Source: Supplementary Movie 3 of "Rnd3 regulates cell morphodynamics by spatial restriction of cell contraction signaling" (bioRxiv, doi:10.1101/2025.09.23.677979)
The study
The authors use light- and chemically-induced perturbations, knockdown and live imaging in cultured human A431 cells to ask how Rnd3 is connected to the Rho GTPases Rac1 and RhoA, and what it does in cell movement.

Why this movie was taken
It shows Rnd3 in an unperturbed, spontaneously migrating cell on fibronectin-coated glass. Single merged panel. Green: Rnd3 fused to mCitrine, expressed at low level; Rnd3 is considered active when at the plasma membrane, so its TIRF signal is used as the activity readout. Magenta: mCherry, a volume marker, also used to find the cell edge. Where both are strong the overlay looks white. TIRF microscopy shows only the part of the cell close to the glass. No drug, light activation or knockdown is applied. One frame every 20 s (3 per min), 180 frames, 00:00 to 59:40 min:s on the printed clock. Scale bar 10 µm.

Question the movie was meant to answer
How is Rnd3 distributed in the cell attachment area over time, and does its local level change with movements of the cell edge?

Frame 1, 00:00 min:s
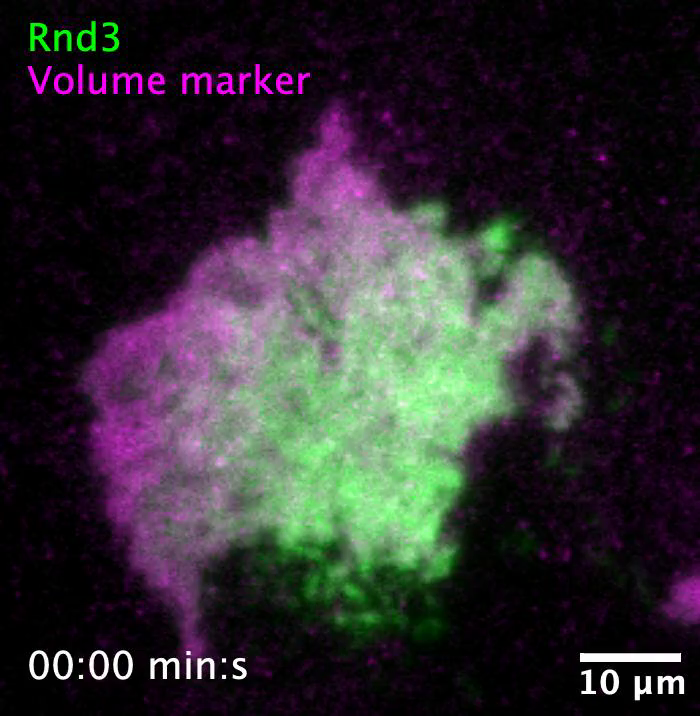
This is a single A431 epidermoid carcinoma cell crawling on fibronectin. In migrating cells generally, Rac1 drives actin-based protrusion while RhoA, through ROCK and myosin, drives contraction and retraction. Rnd3 is an atypical GTPase that stays GTP-bound, so it is controlled mainly by its amount and location: its farnesylated tail holds it at the plasma membrane, and phosphorylation with 14-3-3 binding can pull it into the cytosol. At the membrane it can dampen RhoA signalling through p190RhoGAP and ROCK1. With nothing perturbing the cell, the movie asks whether local Rnd3 follows the edge as it advances and withdraws.

The cell is already strongly asymmetric. Rnd3 is enriched across the central attachment area and toward one side, while the broad opposite margin and the two pointed extensions contain cytoplasm, shown by the volume marker, but little Rnd3. The Rnd3-rich side has a notched, indented edge, and beyond it lie Rnd3-positive patches with almost no volume marker, probably thin membrane folds or remnants holding little cytoplasm. I would guess that the smooth, Rnd3-poor margin is the protruding front and the ragged side is retracting, but one frame cannot show motion. Membrane that has only recently formed, or lies farther from the glass, could also contribute to the difference.

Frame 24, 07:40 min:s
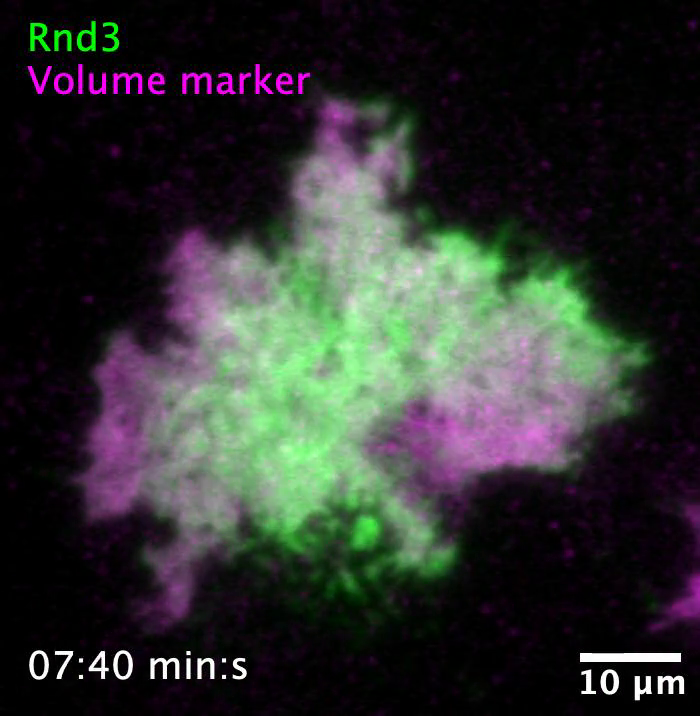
The cell built its largest new protrusion from the notched, Rnd3-rich side, so my guess that this whole side was retracting was wrong. The thin arm there filled out over about five minutes into a fan roughly 15–20 µm across, rich in cytoplasm but poor in Rnd3, probably by Rac1-driven actin assembly. The fan then turned: its lower part kept advancing across the notch and into the area of the cell body, apparently beneath it, and stayed Rnd3-poor, while its upper and outer rim stalled or drew back slightly, became spiky like retraction fibres, and gained Rnd3. Where the fan met the body, a line dim in both markers ran ahead of it, so membrane there was probably displaced or lifted rather than simply stripped of Rnd3. The upper extension behaved more simply, growing Rnd3-poor at first and gaining Rnd3 as its tip frayed.

Meanwhile the smooth opposite margin broke into separate lobes as the membrane between them withdrew. Local Rnd3 therefore seems low during advance and higher once advance stops. Rnd3 may be recruited where RhoA-driven contraction begins, or may simply reach new membrane later than cytoplasm does; the movie cannot yet separate these.

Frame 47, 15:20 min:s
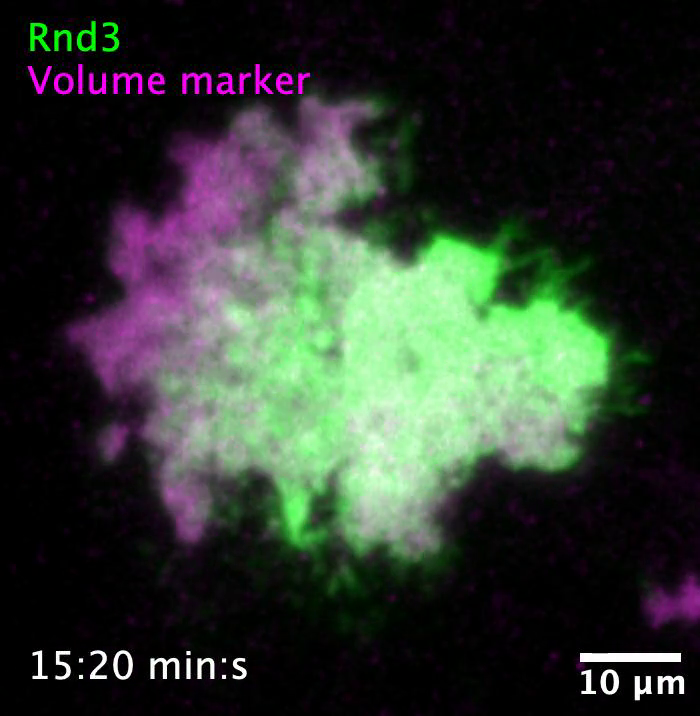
The cell is now polarised the other way along its long axis: it withdraws at the outer rim of the fan and spreads on the opposite side. The rim pulled back about 4 µm, leaving Rnd3-positive retraction fibres. Across the fan's centre Rnd3 rose by about 80% while the volume marker stayed level, so closer contact with the glass alone is a poor explanation. This membrane was already several minutes old, which weakens the idea that Rnd3 simply arrives late. RhoA-driven contraction with Rnd3 recruited as a brake would fit, but neither RhoA nor myosin is shown, and membrane folding could also concentrate Rnd3.

The fan's Rnd3-poor inner part crossed the notch into the body area, then filled with Rnd3 over about three minutes from 11:40, after its advance slowed. The Rnd3-rich half now ends at a sharp straight border, which appeared where this inner front halted; overlapping sheets of the same cell therefore explain it better than a second, abutting cell.

Opposite, new Rnd3-poor lobes spread toward the upper extension. The neighbouring lower margin, however, withdrew by up to about 7 µm without comparable enrichment, so retraction and high Rnd3 are not strictly coupled.

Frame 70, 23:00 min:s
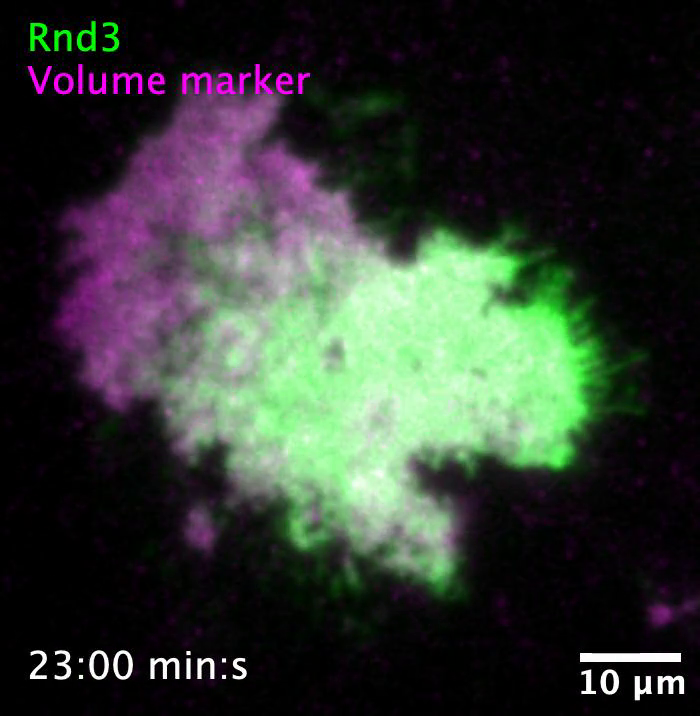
The cell has consolidated the reversal into a front and a rear. On the far side from the fan, separate lobes fused into one broad lamella that advanced about 5 µm, probably by Rac1-driven actin assembly, and stayed Rnd3-poor. Most of this advance was over by 19:00; its middle then held nearly still for about four minutes yet remained Rnd3-poor, so stopping does not by itself bring Rnd3 in. The fan's rim withdrew another 2 µm or so, with high Rnd3 and more retraction fibres, while cytoplasm began to drain from it.

The upper extension thinned, pinched off and emptied of cytoplasm, leaving faint Rnd3-positive remnants; a Rnd3-poor lobe then spread over its base. Below, a lobe grew Rnd3-poor until about 19:00, then narrowed and filled with Rnd3 within three to four minutes, while the margin beside it pulled back and reopened the notch. The lamella, parts of it older than that lobe, stayed Rnd3-poor, so withdrawal fits better than membrane age.

Rnd3 could be restraining RhoA where contraction begins, but this is still correlation. The straight border has blurred as the Rnd3-rich zone blended into the body, as expected within one cell.

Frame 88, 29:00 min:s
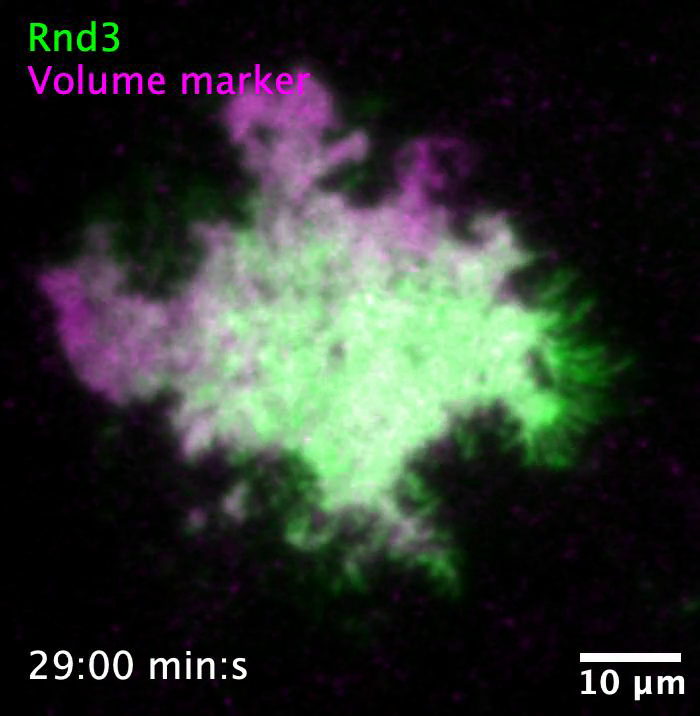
The front did not last: the cell is now contracting on several sides and protruding only in small lobes. The broad lamella stopped advancing as a unit; its middle crept back from about 24:00, then collapsed fastest between 26:20 and 27:40, about 11 µm in all, leaving two separate Rnd3-poor lobes. For the first three minutes the withdrawing margin stayed Rnd3-poor. It turned Rnd3-rich by 27:40 mainly because it had drawn back to a base that already held Rnd3, where Rnd3 rose only about 15%. Faint Rnd3-positive membrane stayed behind. This withdrawal therefore began without Rnd3 enrichment and supports the link to edge behaviour only weakly.

The fan's rim withdrew fastest after 27:00, leaving a fringe of Rnd3-rich retraction fibres; the lower lobe also emptied and the notch widened. Here cytoplasm drains while membrane stays attached to fibronectin, so a high Rnd3-to-volume ratio need not mean fresh recruitment. Lifting off the glass could also dim the volume marker.

Between the upper lobe and the fan, a cleft opened by 25:00, then was bridged from 28:00, with a new Rnd3-poor protrusion growing out there. Local Rac1 activity probably restarts protrusion next to Rnd3-rich membrane, though Rac1 is not shown.

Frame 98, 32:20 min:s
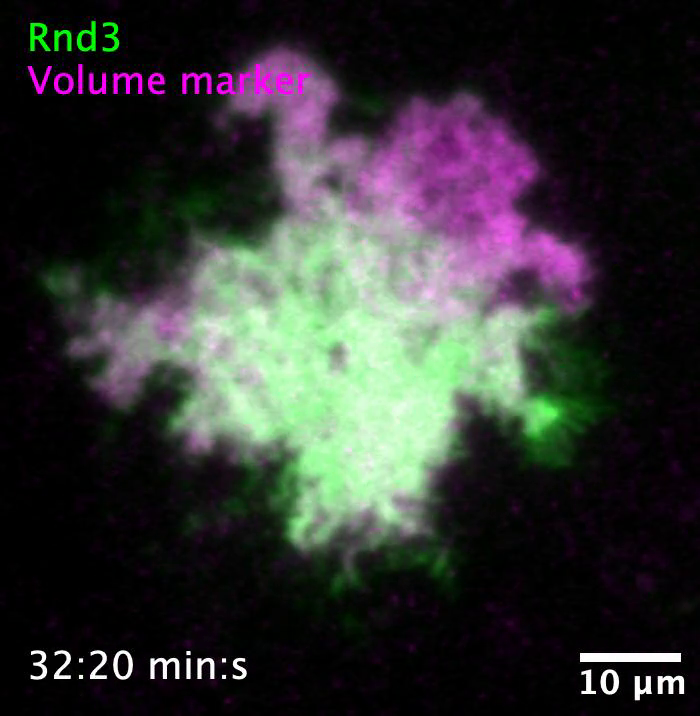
The cell is setting up a new front between the upper lobe and the old fan: the small protrusion seen at 29:00 surged outward about 4 µm in the first minute, then spread sideways into a Rnd3-poor sheet about 15 µm wide. From about 31:00 it also sent an arm toward the fan, bringing the whole front to more than 20 µm. Rac1-driven actin assembly probably powers this, though the rounded start could have been partly pressure-driven.

Most telling, the older Rnd3-containing membrane at its base, including a small spur, lost Rnd3 as protrusion resumed. In the spur the Rnd3 signal itself fell by about 40% by 31:20 while the volume marker rose slightly. Neither delayed delivery to new membrane nor mixing with incoming cytoplasm can explain that; release of Rnd3, thinning out by membrane flow, or a fresh sheet sliding underneath could.

Meanwhile the opposite lamella shrank and became relatively richer in Rnd3, the upper lobe narrowed, and the fan's cytoplasm withdrew, leaving fibres that then dimmed. One exception is the body edge beside the notch, which bulged outward 2–3 µm while staying Rnd3-rich, so high Rnd3 does not strictly mark retraction.

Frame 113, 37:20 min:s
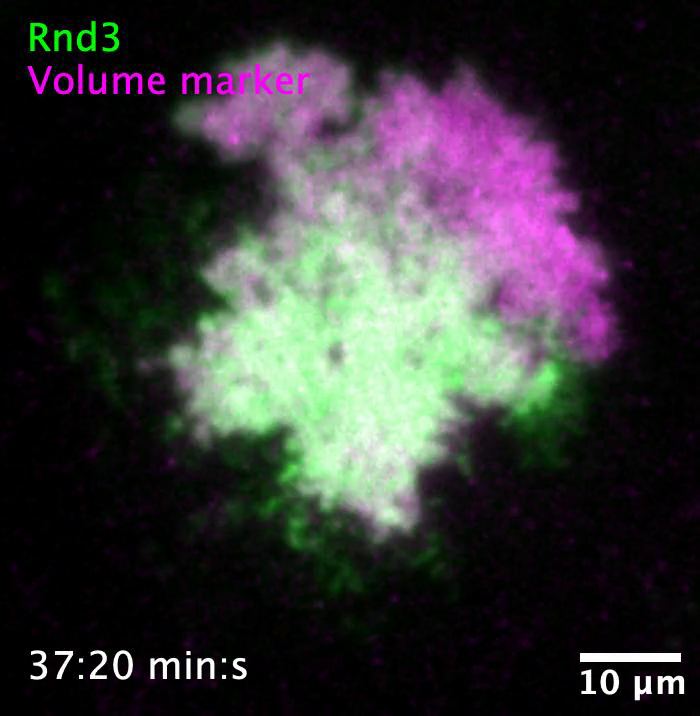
The cell has turned its new protrusion into a broad front and is withdrawing on the opposite side. The sheet and its arm merged into a continuous Rnd3-poor crescent reaching the old fan, their edges advancing about 3 µm, probably by Rac1-driven actin assembly. Much of its outer part is now over five minutes old yet still Rnd3-poor, again arguing against slow Rnd3 delivery. Further back, however, Rnd3 returned to the sheet's base between about 32:20 and 35:00, rising by a third while the volume marker hardly changed, so depletion is kept only in a band behind the advancing edge. Its arm stalled from 34:00 to 35:40, when its tip thinned and looked richer in Rnd3, then broadened and became Rnd3-poor again; overlap with old fan membrane could contribute.

The opposite lamella withdrew roughly 7–9 µm, leaving faint Rnd3-positive membrane, and the body's lower end narrowed, also leaving Rnd3-rich fragments. RhoA-driven contraction is likely but unseen.

The upper lobe sent a Rnd3-poor protrusion sideways, then regained some Rnd3. Beside the notch, a cleft opened at 34:00 and refilled by 36:40 with Rnd3-rich membrane, another exception, unless the cell briefly lifted from the glass and reattached.

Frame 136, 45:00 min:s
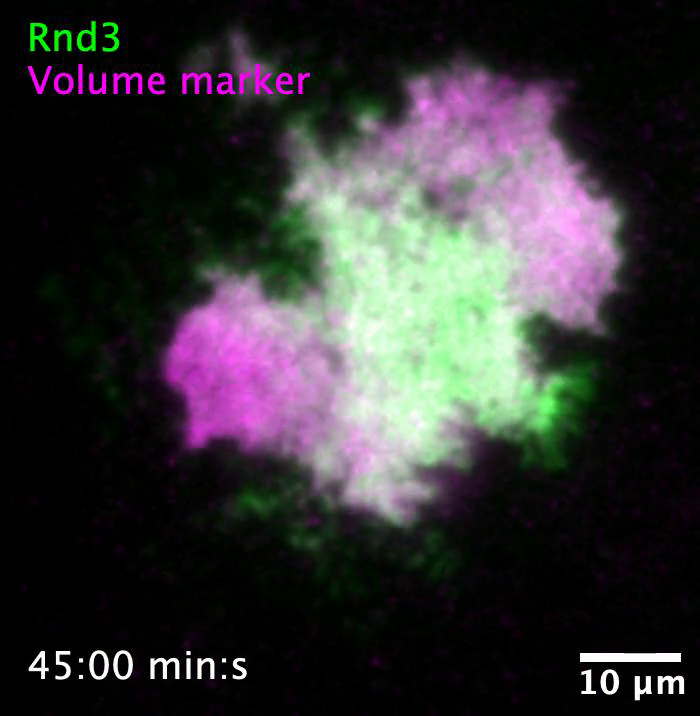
The cell shows two rapid losses of Rnd3 here. First, the crescent extended inward: between 37:40 and 39:00 its Rnd3-poor zone swept about 8 µm into the body beside the old fan, halving Rnd3 there while its outer edge moved little. A line dim in both markers ran ahead of it, so a sheet sliding beneath older membrane is likely. Rnd3 refilled this area by about 41:40.

The cell then shifted protrusion to the side it had been withdrawing from. Beside the former opposite lamella, the Rnd3-rich edge first drew in 2–3 µm. Rnd3 was already falling there by 39:20, as the edge turned; the tip then crept out only about 2 µm and the lower flank about 5 µm, as a lobe over 10 µm wide cleared. By 43:20 Rnd3 had dropped to a third while cytoplasm stayed bright, and no dim line crossed the area. Mixing with incoming cytoplasm cannot explain this; Rnd3 release into the cytosol or removal from the membrane is more likely, perhaps accompanying Rac1 activation, which is not shown.

The crescent's outer margin stalled and gained Rnd3, mainly from 40:00 to 43:40; its upper shoulder, though still advancing in places, gained nearly as much. The upper lobe retracted to remnants. Clefts reopened beside the old fan and behind the new lobe, leaving Rnd3-positive membrane.

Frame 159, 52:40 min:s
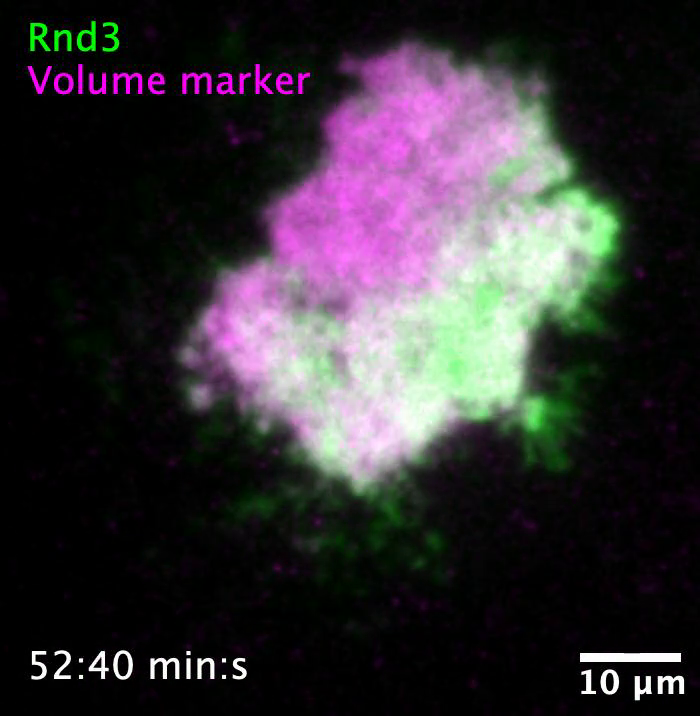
The cell has moved protrusion again, to the margin above its body, so the lobe prominent at 45:00 was only a brief front. The crescent's upper shoulder surged outward by 47:40, then spread sideways past the base of the old upper lobe until it met that lobe, its edge advancing about 7 µm, probably by Rac1-driven actin assembly. Behind this edge, a Rnd3-rich part of the body cleared, and the border of the Rnd3-poor zone moved inward about 10 µm, mainly between 47:20 and 50:20, with the flank toward the old lobe following until about 52:00. Loss of Rnd3 thus reaches well behind the active edge. Because the border moved at about 3 µm/min, a plausible speed for an advancing edge, a sheet sliding underneath remains as likely as release in place.

Elsewhere Rnd3 rose. The 45:00 lobe's cleared band first ran along the lower margin until about 49:20; Rnd3 then returned to both as the lobe withdrew several micrometres with gaps and fraying and the lower margin drew in up to 4 µm. The crescent's outer margin gained Rnd3 by 48:40 with little displacement, before a cleft cut in above and its lower tip withdrew. Rnd3 may mark contraction early here, but RhoA remains unseen.

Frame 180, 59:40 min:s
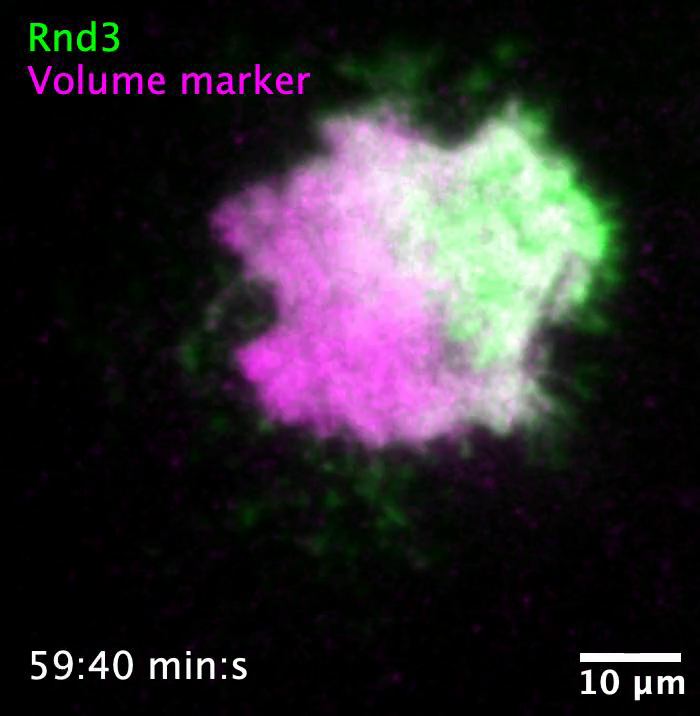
The cell has swung its front again, from the upper margin toward the 45:00 lobe's side. Rnd3 clearing spread down from the sheet into the formerly Rnd3-containing lower body mainly from 54:00 to 57:20, and deepened to the end, with Rnd3 falling by well over half while cytoplasm stayed bright. Mostly afterwards two Rnd3-poor lobes pushed out about 2–4 µm, probably by Rac1-driven actin assembly; the upper one had crept out about 1 µm before. The lower margin withdrew about 4 µm until 55:00, then held still while it cleared, so Rnd3 loss there did not require that margin to advance. A dim, mottled line between sheet and lower body until about 56:40 suggests that a sheet sliding underneath contributed.

The frayed 45:00 lobe was cut off by a widening cleft, thinned to an arm and was reduced to remnants. The upper margin withdrew about 6 µm, mostly after 57:00. Rnd3 in the sheet behind it had begun to rise by 56:00, slightly before most of the withdrawal, and Rnd3-positive patches stayed attached. RhoA-driven contraction fits but is unseen. The crescent's outer rim, however, stayed Rnd3-rich while barely moving. Across the hour, Rnd3 follows shifting edge behaviour clearly but imperfectly; causation remains untested here.

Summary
This A431 cell moves by repeatedly relocating protrusion around its margin, and Rnd3 in its attachment area is reorganised as it does so. It began with a broad Rnd3-poor margin opposite a Rnd3-rich side (00:00). A Rnd3-poor fan then grew from the rich side by 07:40; as its rim withdrew, it became strongly Rnd3-rich (15:20). The opposite lamella advanced until about 19:00, held, then split and withdrew (24:00–37:20). A new Rnd3-poor front surged out beside the old fan (29:00–37:20), swept inward (37:40–39:00), then stalled and gained Rnd3 from 40:00. Protrusion moved to the opposite side (45:00), the upper margin (47:40–52:40) and finally back toward the opposite side. By 59:40 the cell's attachment area was about a quarter smaller, with a cleared half facing a Rnd3-rich half.

In other work on A431 cells, Rac activity peaks in protrusions and Rho activity rises during retraction [PMC10724141]; membrane-bound Rnd3 activates p190RhoGAP, which lowers active RhoA [PMC3690454]. Local Rnd3 gain and loss that limits contraction would fit, but RhoA, Rac1, actin and myosin are not shown.

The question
Largely answered for this cell. Rnd3 is patchy and changes within minutes. Near edges advancing faster than 1 µm/min, Rnd3 relative to the volume marker was about 0.64 of the cell's average, against about 1.0 at still or withdrawing edges, so the main effect is depletion during advance rather than strong enrichment during retraction. The correlation with edge velocity is negative but weak (about −0.3) and strongest about one minute after the movement, sampled in one-minute steps. In the study's control cell with untagged mCitrine, the same ratio stayed near 1 (0.98–1.07), so cell height or edge thickness alone does not produce the pattern. The clearest frames are 15:20 (Rnd3-rich withdrawing rim), 32:20 (Rnd3-poor new front), 45:00 (cleared lobe) and 59:40 (two opposed domains). Exceptions remain: a lower margin withdrew without comparable enrichment by 15:20, the lamella began withdrawing while Rnd3-poor (24:00–27:00), a Rnd3-rich edge bulged outward near 32:20, and the final outer rim was rich but nearly still. Membrane folding or overlap could contribute. One cell gives correlation, not cause.

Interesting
1. Rnd3 left existing membrane, most clearly beside the old lamella (39:00–43:20), where it fell to a third in place as the edge turned outward; at 54:00–57:20 the lower margin cleared while still. Active Rac1 may drive this: in the study's separate Rac1 perturbation cell, Rnd3 fell by about 10–15% while the control did not, and recovered on reversal. ROCK phosphorylation can also release Rnd3 through 14-3-3 [PMC3690454]. I am fairly confident of the clearing, less of its order or mechanism, since on average Rnd3 follows the edge. Test with an inert membrane marker, a Rac1 sensor in the same cell, and Rnd3 mutants unable to bind 14-3-3.

2. Rnd3-poor zones had borders that travelled inward: about 8 µm in 80 seconds (37:40–39:00), about 10 µm in three minutes (47:20–50:20). The first, like the fan's inner front near 07:40, ran behind a line dim in both markers, so a sheet sliding beneath the body is likely there; switch-like feedback could still shape the two large domains at 59:40. Confidence is moderate for the zones, low for feedback. Test with photobleaching, volumetric imaging and local Rac1 activation at graded doses.

3. Withdrawn margins left Rnd3-positive, cytoplasm-poor fibres and fragments, some of which later dimmed. Rnd3 may persist on adherent membrane after cytoplasm drains. I am confident they exist, but not that Rnd3 is selectively retained. Test with membrane and integrin markers, and electron microscopy.

